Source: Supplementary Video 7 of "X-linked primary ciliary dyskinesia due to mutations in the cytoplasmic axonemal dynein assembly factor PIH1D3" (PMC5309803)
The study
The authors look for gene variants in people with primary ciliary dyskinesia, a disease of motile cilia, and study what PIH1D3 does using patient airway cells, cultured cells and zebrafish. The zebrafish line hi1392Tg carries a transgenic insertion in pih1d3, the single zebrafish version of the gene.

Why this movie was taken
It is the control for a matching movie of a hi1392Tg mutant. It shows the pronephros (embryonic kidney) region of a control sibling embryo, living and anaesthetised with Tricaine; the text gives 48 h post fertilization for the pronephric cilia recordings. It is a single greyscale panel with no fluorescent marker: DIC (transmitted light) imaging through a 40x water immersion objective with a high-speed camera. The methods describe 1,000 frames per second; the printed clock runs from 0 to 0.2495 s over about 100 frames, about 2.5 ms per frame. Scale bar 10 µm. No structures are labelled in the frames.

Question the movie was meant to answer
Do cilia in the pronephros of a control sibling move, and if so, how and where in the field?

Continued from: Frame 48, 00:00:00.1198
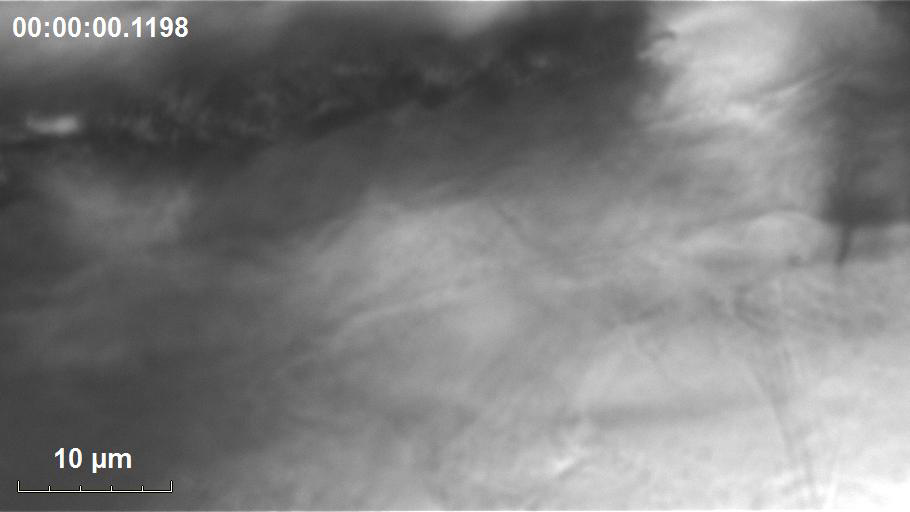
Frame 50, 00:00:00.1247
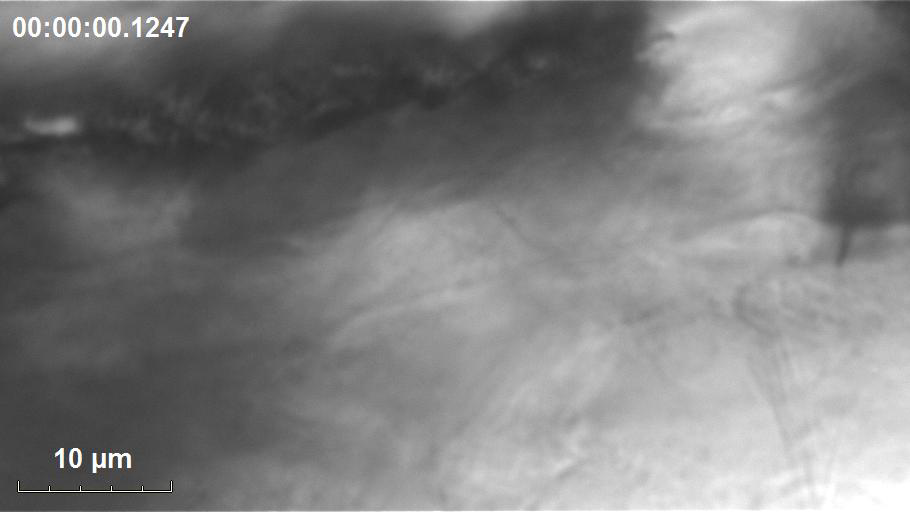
The passing bodies keep moving while their outline changes. The dome-shaped area opens into a broad oblique band by 0.1222 s and into several oblique streaks by 0.1247 s, but the bright parts continue away from the oblique lines, about 3–4 µm per frame. Blood cells that turn, deform or overlap in a vessel, seen out of focus and through striated tissue, could change outline like this. A cilia bundle fanning out would stay near its base, so the steady one-way advance argues against it. Fresh shading is entering higher up on the far side of the lines, so the file has not ended.

Between the pigment patches, the cilia steepen toward the neighbouring patch, and by 0.1247 s they have nearly reached the next crest, so the rhythm is on schedule. The filament beneath the long patch keeps passing its bends toward the gap.

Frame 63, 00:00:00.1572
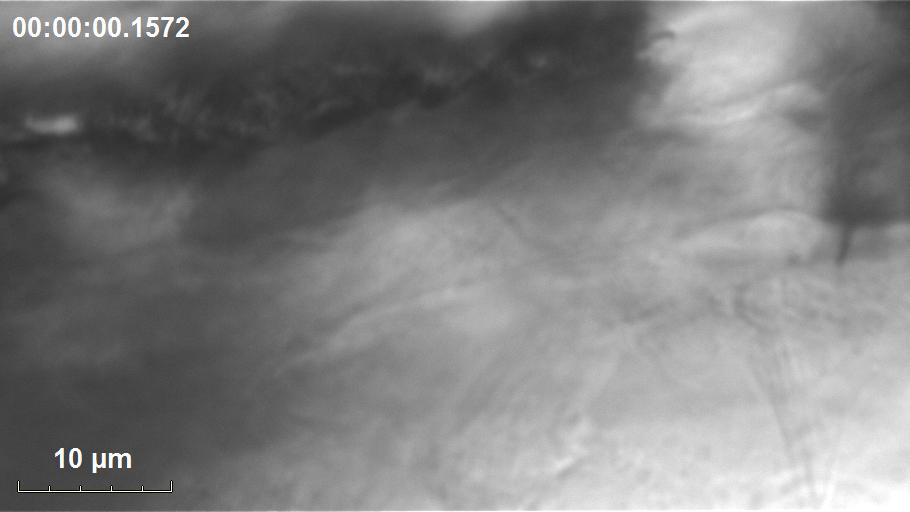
The cilia between the pigment patches are still beating at their established rhythm. Kinked crests are present at 0.1422 and 0.1572 s, 15 ms apart. Between crests the bend moves toward the neighbouring patch, about 1.3 µm per frame, or some 8 µm in each beat. The filament beneath the long pigment patch does the same: its bends are about 8 µm apart and run at about 0.5 mm/s. Bends travelling along axonemes normally run from base to tip, so the tips probably point toward the neighbouring patch, though the bases are hidden.

Below, the streaks of the earlier bodies fade out along the path, and a new rounded one enters on the far side of the oblique lines near 0.14 s, crosses them around 0.15 s and lies beyond them by 0.1572 s. This is the opposite direction to the ciliary bends, as would be expected of separate blood flow. Fine mid-field striations change as such bodies pass and show no beat of their own.

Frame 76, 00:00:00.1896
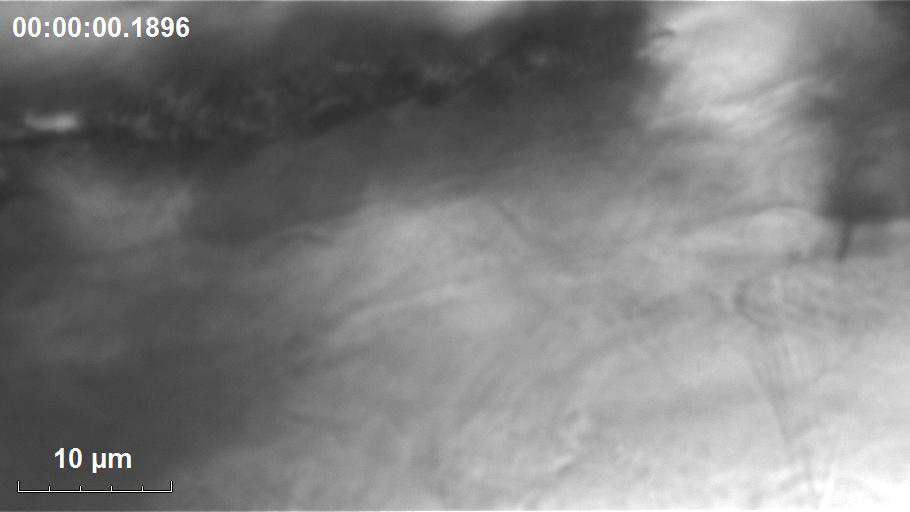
The ciliated line keeps its rhythm at both places. In the gap between the pigment patches, the folded shape returns about every 15 ms, with crests close to 0.170 and 0.185 s, and by 0.1896 s the cilia form a rounded wave moving toward the neighbouring patch. Beneath the long patch, the fainter filament carries its travelling bends without a break. Such steady timing suggests dynein activity switching in a regular cycle along anchored axonemes.

Below, two more probable blood cells pass. One bright front is entering on the far side of the oblique lines at 0.1621 s and crosses them near 0.170 s; another enters at about 0.177–0.18 s, and a streaked body lies beyond the lines by 0.1896 s. Direction and speed, somewhat over 1 mm/s, match the earlier ones, while the lines stay fixed. Fine mid-field striations change only as these bodies go by.

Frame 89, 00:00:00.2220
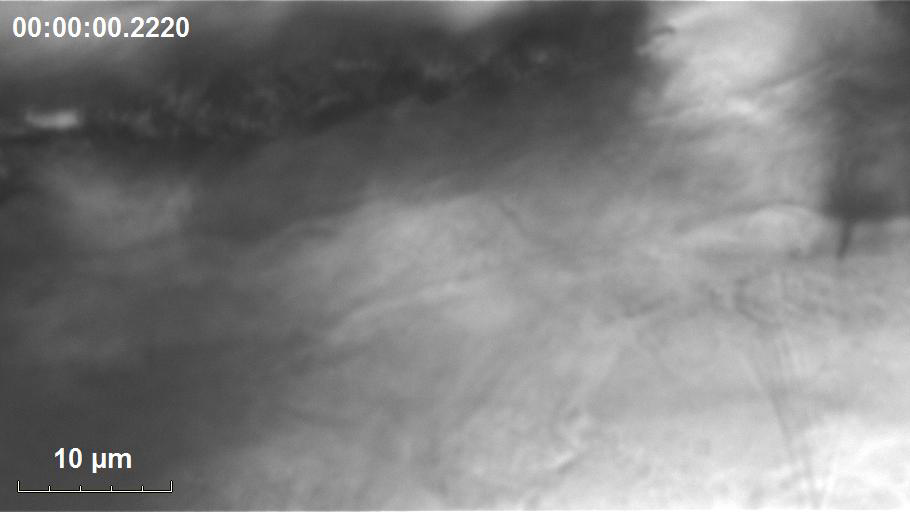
The cilia keep beating on both stretches of the ciliated line. In the gap between the pigment patches, a crest stands beside the neighbouring patch at 0.1996 s, when one is due, and the filaments look broadly alike at 0.2071 and 0.2220 s, 15 ms apart. The wave on the filament beneath the long pigment patch also persists, though it shows less clearly against the brightening tissue.

Below, the probable blood cells have not stopped. The streaked body beyond the oblique lines disperses into the mid-field, and a rounded bright one enters at about 0.197 s, crosses lower down near 0.205 s and reaches the far end of the path by 0.222 s, at about 1.5 mm/s. It is fainter against the bright tissue beside the lines than earlier ones, but its rounded outline holds over some 30 µm, which a bundle anchored in one place could not do. Another is entering at the end of this interval.

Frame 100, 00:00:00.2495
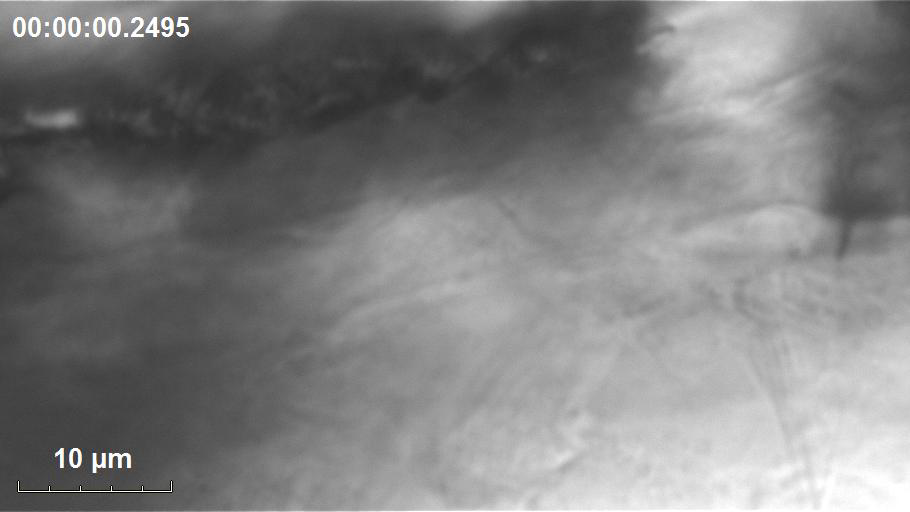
The cilia between the pigment patches beat to the end of the recording. Their filaments look alike at 0.2220 and 0.2370 s and rise once more toward the neighbouring patch at 0.2495 s. Over the whole recording the rhythm averages about 68–69 Hz by the printed clock, with no loss of timing. The filament beneath the long pigment patch also beats throughout, slightly slower at about 65 Hz, so the two are probably separate bundles keeping their own time in one tubule. Anchored, sustained travelling bends are what working dynein arms should give in a control sibling.

Below, another probable blood cell crosses the oblique lines at about 0.225 s and moves away from them in the usual direction, reaching the far end of the path near 0.242 s; more shading enters behind it. The lumen walls and the fluid itself are not seen, but the bends all run toward the neighbouring patch, opposite to the blood, and fluid probably moves with them.

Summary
In the zebrafish pronephros, multiciliated cells driven by axonemal dynein push filtrate toward the cloaca (PMC9844391); Pih1d3 is thought to help assemble those dyneins in the cytoplasm. In this control sibling, cilia beat along one oblique line that crosses the field, probably a tubule lumen. They show at two places: a thick bundle in the bright gap between the pigment patches, and a thinner wavy filament beneath the long pigment patch, at least 25 µm long. Both carry bends about 8 µm apart that travel toward the neighbouring patch at 0.5–0.6 mm/s, throughout the recording. The gap bundle repeats about every 14.6 ms (68–69 Hz by the printed clock) and the other about every 15.5 ms (65 Hz).

Below the line, bright and dark bodies cross the fixed oblique lines one way, opposite to the ciliary bends, at about 1.5 mm/s and uneven intervals, to the end. They are most likely blood cells in a vessel beside the tubule. Comparable one-way shading also passes in the matching mutant movie, where no such regular ciliary wave is seen.

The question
Yes, cilia move, very probably in one tubule. In the gap between the pigment patches they slope, fold into a kinked crest and relax about every six frames; 0.0474 to 0.1148 s shows this well. Beneath the long pigment patch, the fainter filament shows a row of travelling bends. In other work, beating multicilia in this tubule form the same rhythmic sinusoidal wave (PMC7112233). The pattern is a steady wave running along the tubule, not a sideways flap. A view from one side cannot tell a flat wave from the corkscrew reported elsewhere. The bowed band below the dark process, the mid-field striations and the oblique lines show no beat. Lumen walls, ciliary bases and the fluid itself are unresolved.

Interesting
1. The rate is over three times the roughly 20 Hz I recalled. Successive crests look alike, so two crests per beat is unlikely; temperature or a fast clock remain possible. By a printed clock with the same frame step, cilia in the sibling olfactory movie beat near 50 Hz, whereas other work finds about 20 Hz at 4 days (PMC8393663). A clock running about twice too fast would explain both, though age, temperature or line could too. Filming a timed light source with the same camera settings would test it.

2. The two bundles differ by about 4 Hz and drift in and out of step. They may be separate multiciliated cells that are only weakly coupled by the fluid. Longer recordings of Arl13b-GFP cilia, with membrane-labelled cells, would show whether neighbouring bundles ever lock together.

3. The bends run opposite to the blood. If the vessel is the cardinal vein, where blood returns headward, the bends run tailward, as expected for fluid moving to the cloaca. I am fairly confident of the opposite directions, less of the vessel. Labelled red cells (gata1:dsRed) and tracer beads in the lumen would settle both.

